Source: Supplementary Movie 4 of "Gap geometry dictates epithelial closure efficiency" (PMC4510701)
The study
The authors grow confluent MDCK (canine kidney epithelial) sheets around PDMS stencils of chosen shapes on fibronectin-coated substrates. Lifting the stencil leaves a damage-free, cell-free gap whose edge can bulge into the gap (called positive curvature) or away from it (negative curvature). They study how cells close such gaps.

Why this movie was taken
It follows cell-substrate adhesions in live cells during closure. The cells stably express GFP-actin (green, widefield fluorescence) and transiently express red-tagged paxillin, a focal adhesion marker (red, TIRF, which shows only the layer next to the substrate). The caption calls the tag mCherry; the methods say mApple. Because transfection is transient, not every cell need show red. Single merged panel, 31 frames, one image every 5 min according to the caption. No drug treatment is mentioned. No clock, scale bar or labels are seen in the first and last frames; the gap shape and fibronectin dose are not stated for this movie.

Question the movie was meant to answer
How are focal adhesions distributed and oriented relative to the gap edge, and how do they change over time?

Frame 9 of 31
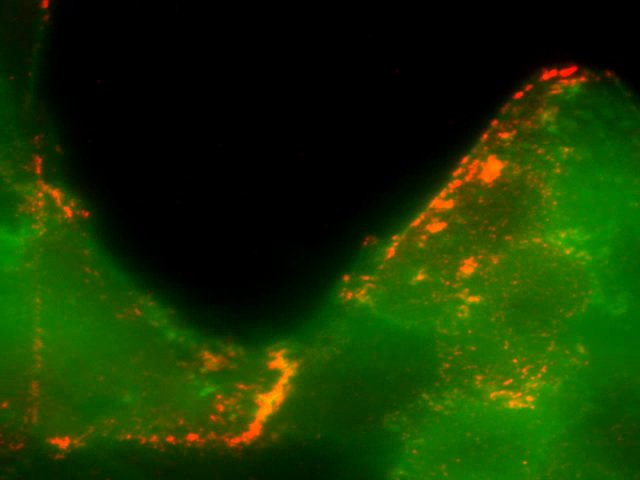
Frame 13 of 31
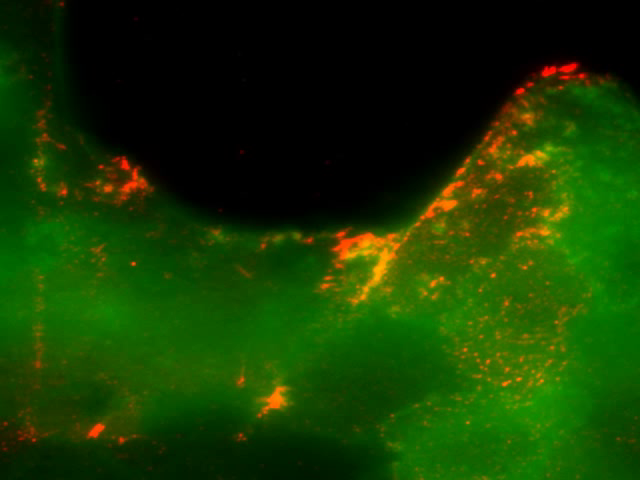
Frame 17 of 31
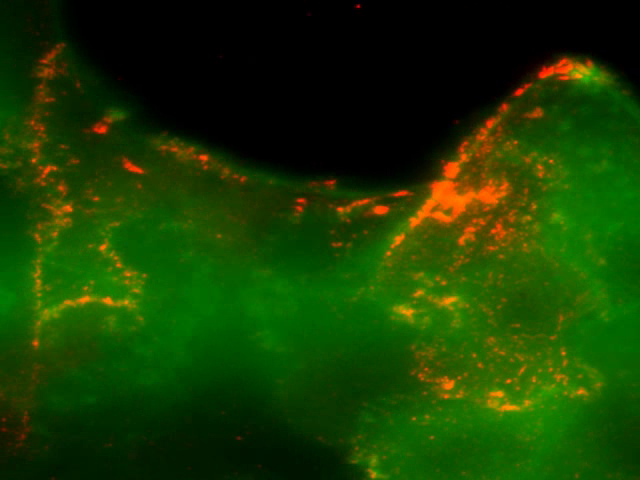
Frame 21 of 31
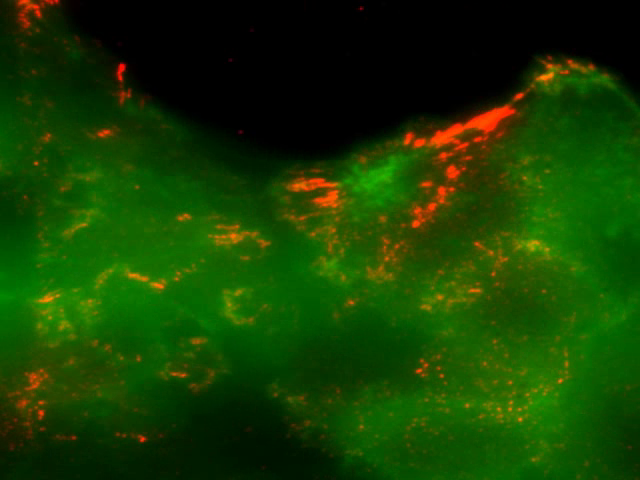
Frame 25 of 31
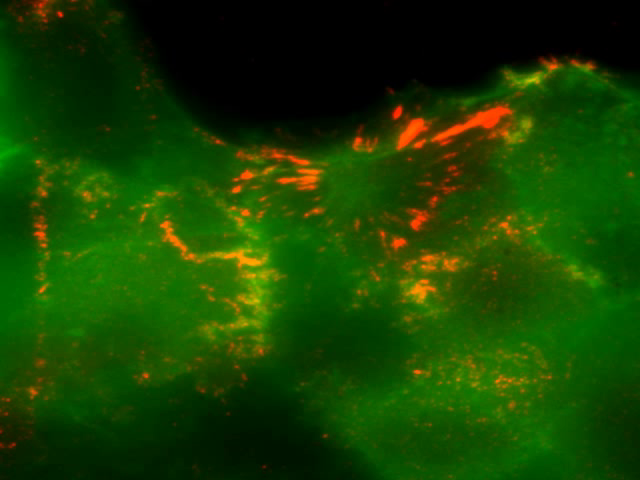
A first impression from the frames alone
Paxillin keeps returning to the original gap outline, on the right flank and base as well as the left. Seen: the left paxillin column keeps its lateral position to the end, although its upper end shifts by frames 25-31. My notes treated only this column as persistent. By eye, the streak row at frames 21-25 and the short diagonal rows at frames 27, 30 and 31 also fall close to the frame-1 right flank, after that line had broken up. A loop at frame 20 ends close to the old corner base. Inference: the substrate may remember the stencil edge, as a step or ridge of fibronectin or cell-made matrix, so any cell crossing it builds adhesions there. This would mean some adhesion patterns report the substrate rather than closure mechanics. Stationary borders around the low-GFP cell are a serious alternative for the right flank.

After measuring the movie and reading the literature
Cells keep adhesions along the vanished gap outline
In the one gap filmed with an adhesion marker, attachment spots kept forming along parts of the old stencil border after cells had covered it, possibly because the stencil left a thin strip of altered coating there.

What cannot be tested comes first. There is one gap and one movie with an adhesion marker, no fibronectin channel for this gap, no junction marker and no gap made without a stencil. The pattern below is measured; its cause is inferred.

In this movie paxillin stays on, or returns to, parts of the frame-1 outline after cells have covered it. Three of six outline segments persist clearly. Line occupancy is 0.67 on the deep and upper left flank and 0.64 on the middle right flank, against 0.06-0.17 on shifted lines; against random cell-covered segments in frames 21-31, p is 0.003, 0.003 and 0.007. A fourth, the upper right, passes but is mixed with front streaks. The base and deepest right flank do not persist (p about 0.23 in frames 15-20 and later). They show brief returns: in frame 20 a basal loop's lower border lies near the old base, after three weak frames. In all 12 time-averaged post-coverage profiles, the strongest ridge is within 0.8 µm of the old line. In single frames the line fails to beat its neighbours in 30 of 119 segment-frames.

A fixed stain is unlikely. Spot patterns are at chance similarity after eight frames, though late spots partly last five minutes (0.53), and the left column is near dark where no red cell lies. Cell borders are the strongest rival. The left row ran beneath equally red tissue in frames 8-9, but later rows on the left lie at a step in red, and the right row follows a red cell's edge. The right flank is unsettled. My scan for the step's position did not put it on the line and was biased.

The source paper shows, on another gap of similar shape, a thin line of lower fibronectin around the edge, and stencil sides were treated with pluronic. A substrate mark is thus plausible, but as a deficit rather than the proposed ridge. Our rows are 1.0-1.3 µm wide on the flanks, broader than the published line. Adhesions at the margins of such a strip would match known behaviour at micropattern borders (PMC7017285); what is new is only the setting. Cell-made matrix would look the same.

Supplementary Fig. 5 marks 'parallel' adhesions near the left edge and base. I have not shown that any published count is affected; those came from fixed gaps. Movie 2 shows no lasting actin line by eye. Labelled fibronectin, paxillin and a junction marker in the same gap would decide it.

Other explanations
1. Cell borders pinned or by chance on the outline (about 20% alone; probably contributes). For: the right-middle row follows a red cell's edge; late left rows sit at a red step. Against: left row under continuous red in f8-9 only (few frames); base row in f20 appears as a lamella arrives (one event). Not settled for the right flank.
2. Matrix made by cells at the starting edge, or a physical step (about 10%). Indistinguishable in this movie from a coating defect.
3. Optical effect or residue (about 4%). Against: spots turn over over tens of minutes and the left line is near dark where no red cell lies (f15). For: one-frame correlation 0.53 late; a substrate step brightening overlying paxillin is not excluded.
4. Original adhesions simply persisting (about 1%). Against: 8-frame correlation at null level; base dark in f16-18.

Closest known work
Nearest opened: PMC7017285 (review, opened): FAK-rich focal adhesions line up at the border of adhesive micropattern and non-adhesive glass in fibroblasts. Same principle. What is left as new: rows along an unintended stencil border beneath a closing epithelium, in one gap.
PMC4510701 (source, opened): the low-fibronectin edge line; not linked to adhesions.
PMC7511357 (opened): endothelial cells cross designed 4-16 µm fibronectin gaps with adhesions on the stripes; much wider gaps.
PMC4309897 (opened, passages): epithelial closure over non-adherent gaps; no paxillin or vinculin text returned.
PMC5739469 (opened): a different silicone barrier reported to leave the fibronectin coating unaffected; speaks against a general effect of barriers.
PMC7357833 (abstract only): contact guidance from gap avoidance.

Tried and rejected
Drift from empty-gap speckle: too little signal (whose main test crashed and was rerun as). Step-position scan across the left line: placed the step at +17 to +23 px, not on the line; the window is biased by the ridge itself, so it neither supports nor locates a barrier. Movie 2 outline search: nothing seen, and actin is not a paxillin test. Movies 1, 6, 7, 8: no adhesion signal. 'Ridge of fibronectin': opposite sign to Supp. Fig. 1. Persistence at base and deepest right: rejected. An earlier wording of 'over two hours' was too long for the measured 90-110 min.

